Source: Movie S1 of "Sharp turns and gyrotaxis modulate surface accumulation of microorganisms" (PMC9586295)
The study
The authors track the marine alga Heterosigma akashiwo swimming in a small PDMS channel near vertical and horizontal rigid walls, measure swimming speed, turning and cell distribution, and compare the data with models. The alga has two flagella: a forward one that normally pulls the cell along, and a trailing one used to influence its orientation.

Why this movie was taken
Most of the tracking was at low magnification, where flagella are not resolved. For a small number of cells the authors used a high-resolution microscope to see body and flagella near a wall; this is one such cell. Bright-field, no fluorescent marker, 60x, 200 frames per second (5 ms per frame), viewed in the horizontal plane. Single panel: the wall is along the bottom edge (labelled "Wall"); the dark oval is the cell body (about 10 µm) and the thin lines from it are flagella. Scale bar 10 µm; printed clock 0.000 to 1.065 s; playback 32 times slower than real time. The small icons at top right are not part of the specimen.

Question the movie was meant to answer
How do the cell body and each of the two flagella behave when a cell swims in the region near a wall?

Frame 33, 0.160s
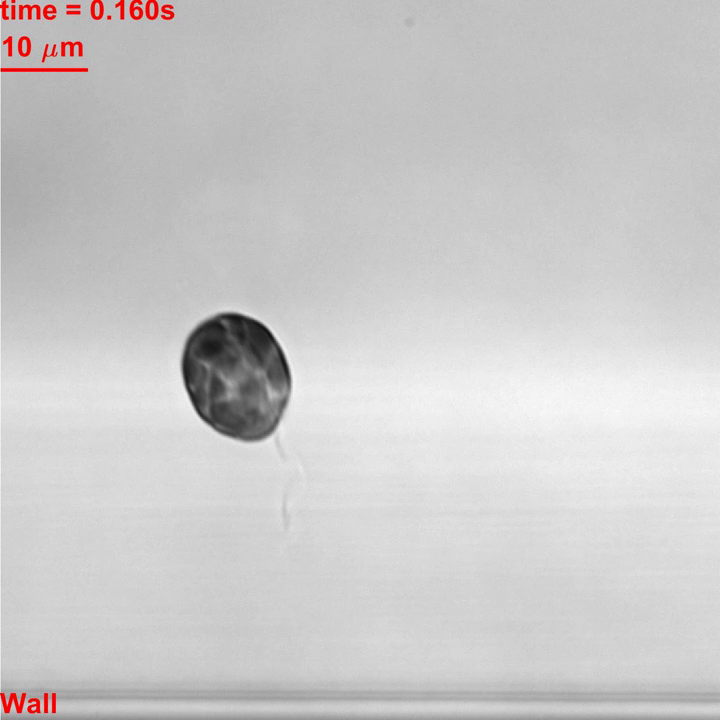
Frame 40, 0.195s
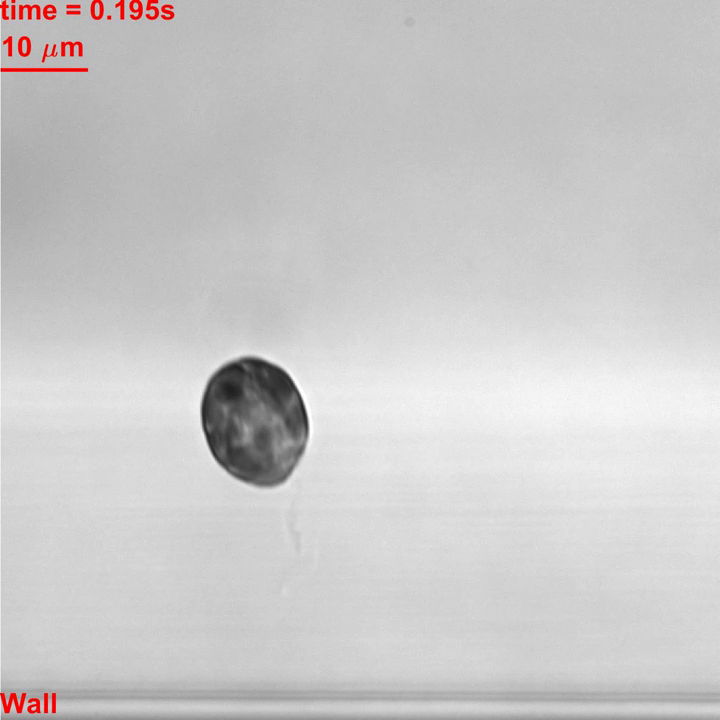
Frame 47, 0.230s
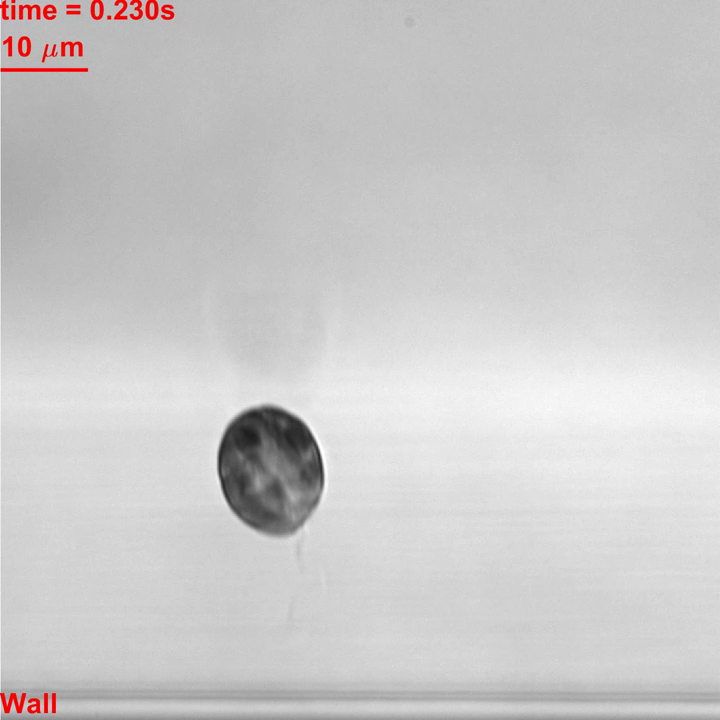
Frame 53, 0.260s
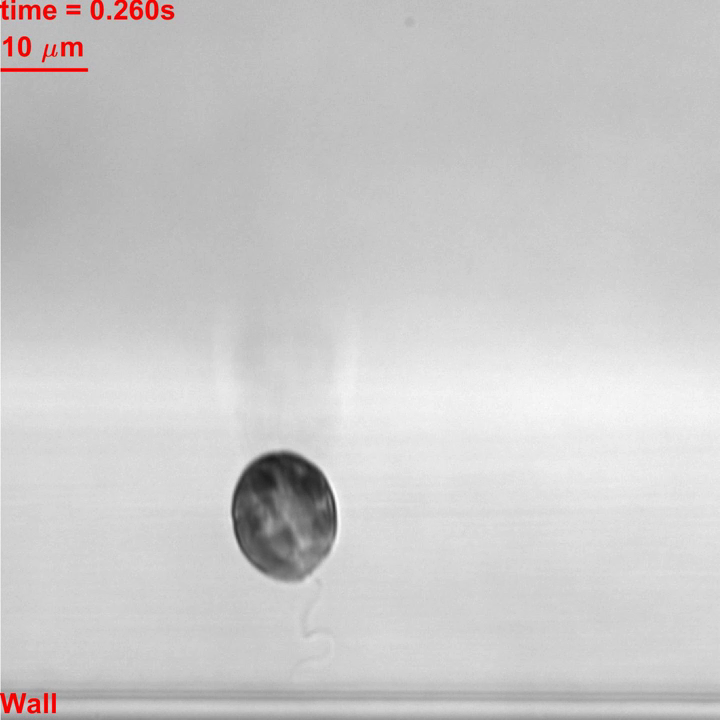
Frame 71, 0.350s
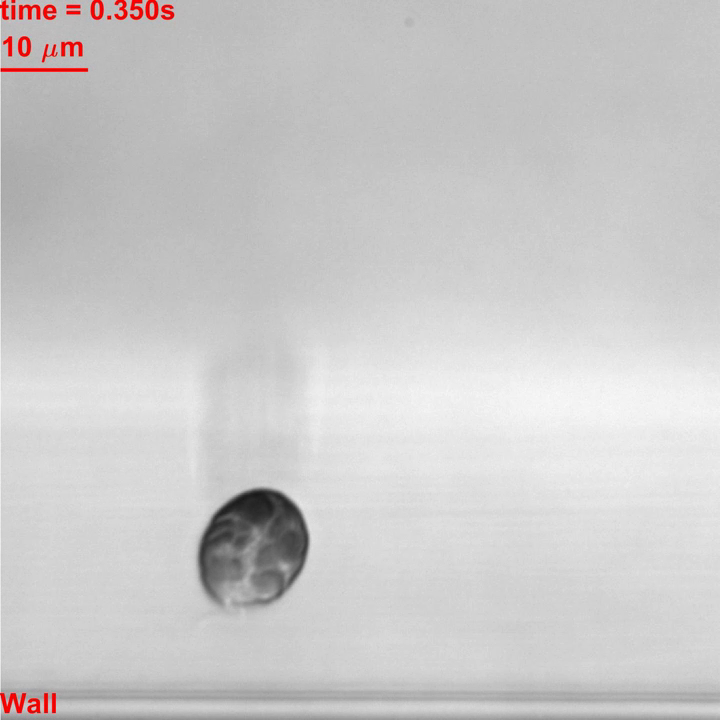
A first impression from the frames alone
The leading flagellum folds and draws back from the wall while the body is still about 10 µm away. Seen: at 0.260 s the flagellum forms a deep S with a hooked end within 1–2 µm of the wall. By 0.270–0.275 s its visible reach is about half, several µm of clear water separate it from the wall, and the cell almost stops by 0.280 s. Inference: passive squeezing between an advancing body and the wall should leave the tip against the wall, so a triggered change in waveform or bending direction is plausible. Other explanations are elastic recoil after brief tip contact, and rotation of part of the flagellum out of the focal plane.

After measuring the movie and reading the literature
Alga's front flagellum draws back from a wall
In one filmed alga, the front flagellum reached a wall, folded and drew back within about 20 thousandths of a second, and the cell almost stopped with its body still about 12 µm away, an event the paper's own figure already labels.

Heterosigma akashiwo pulls itself with a forward flagellum, so that flagellum meets a wall before the body does. In the one event filmed, in the one cell of the one movie, the first reader's description holds. Its cause could not be tested: there is no second cell, manipulation, 3D view or faster recording.

The cell approached at 143-190 µm/s, and its flagellar tip moved toward the wall in 12 of 12 steps. In frames 52-54 (0.255-0.265 s) the tip stalled, nominally 0.5-0.9 µm from the wall edge, while the body front advanced 1.6 µm. The same detector fired in 0 of 60 cell-free windows near the wall, though earlier it was caught on the illumination band (frames 30-37). Contact is likely, not resolved. The flagellum then formed a deep S with a kink that stayed nearly in place. Between frames 54 and 56 its tip moved 3.5 µm away from the wall while the body front advanced 0.7 µm. Speed fell from 178 to 20 µm/s, with the body front 11.5-13 µm from the wall.

Squeezing can explain the stall but not the tip leaving the wall. Defocus is unlikely in frames 53-54, where the traced contour stays 19.4±0.8 and 19.8±1.2 µm. It is less certain in frame 55 (17.0±1.9) and untested afterwards. A mechanical cause remains serious: using a stiffness quoted for another alga, the buckling load (23 pN) about equals the cell's thrust (22 pN), so the flagellum could buckle without sensing anything. Its failure to re-extend for about 90 ms, against a relaxation time of up to about 29 ms, favours an altered beat, but it then lies sideways, which weakens that argument. I put an actively altered beat at 50% and a sensory response at 30%.

The event is already in the source paper. Fig. 3 C-E labels it collision, retraction and full retraction, the text describes the retraction and abrupt slowing, and the abstract attributes it to wall contact. Elsewhere, touching one flagellum of Pyramimonas octopus triggers a shock within about 10 ms. What remains new is a set of numbers from one event.

One caution: the paper's second collision (Fig. 3F, 0.380 s) is not confirmed in focus. The lowest signal at 0.365-0.395 s is 2.4-4.6 µm from the wall, although out-of-focus contact is possible. This cell also swam at about 170 µm/s, against averages of 30-50 µm/s in the low-magnification data, so it may not be typical.

Verdict: real, largely well described, already reported.

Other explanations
1. Mechanical buckling under the cell's own thrust, then recoil or continued beating, without sensing or a lasting change of beat: the force estimate allows the fold. It does not readily give the long absence of re-extension. About 30%.
2. Turning or tilting out of focus as the main cause: frames 53-54 keep a long contour in focus, but frame 55 is uncertain (17.0±1.9 µm) and frames 56-58 are loops and fragments, so part of the apparent withdrawal may be this. It does not by itself explain the stop. About 12%.
3. A spontaneous sharp turn that coincides with the wall: sharp turns also occur in the bulk (Fig. 1B-C), but the stop begins within 1-3 frames of tip arrival. About 5%.
4. Purely passive squeezing against the wall with the tip held there: fits the stall only; contradicted by the tip leaving the wall. About 3%.

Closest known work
Nearest: PMC9586295 (opened; source). Same cell, frames, event and contact-triggered reading. Left as new: only the tip/body numbers and a partial argument against simple squeezing.
PMC7616082 (opened in passages): Pyramimonas octopus; contact with one flagellum suffices for a shock with beat reversal, O(10) ms after distal contact; none below about 3 pN, shock above about 6.6 pN. Same: fast response to flagellar touch. Differs: resting green octoflagellate, cell-cell contact, reversal rather than fold and stop.
PMC10206458 (opened in passages): Paramecium at pillars, avoiding reactions immediate or delayed about 150 ms, triggered in about 10% of contacts. Differs: ciliate.
PMC9068220 (opened in passages): Phytophthora zoospores with a hairy anterior flagellum; in active turns the posterior flagellum stops and the anterior changes gait. Differs: no wall contact in the passages read.

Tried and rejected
Beat-period estimate by lagged image correlation, frames 1-52: no distinct peak, so no claim about frequency. Total flagellar signal as a focus test: contaminated by the body halo. Contour before contact (14.3-15.6 µm, frames 42, 44) is incomplete because parts are out of focus. Tip positions in frames 30-37 are caught on the illumination band. My first report's single contour of 17.7 µm for frame 55 was too exact: jittering gives 17.0±1.9, so the case against defocus is weaker there. The buckling estimate came out in favour of the mechanical rival, so I lowered the active reading from 60% to 50%.

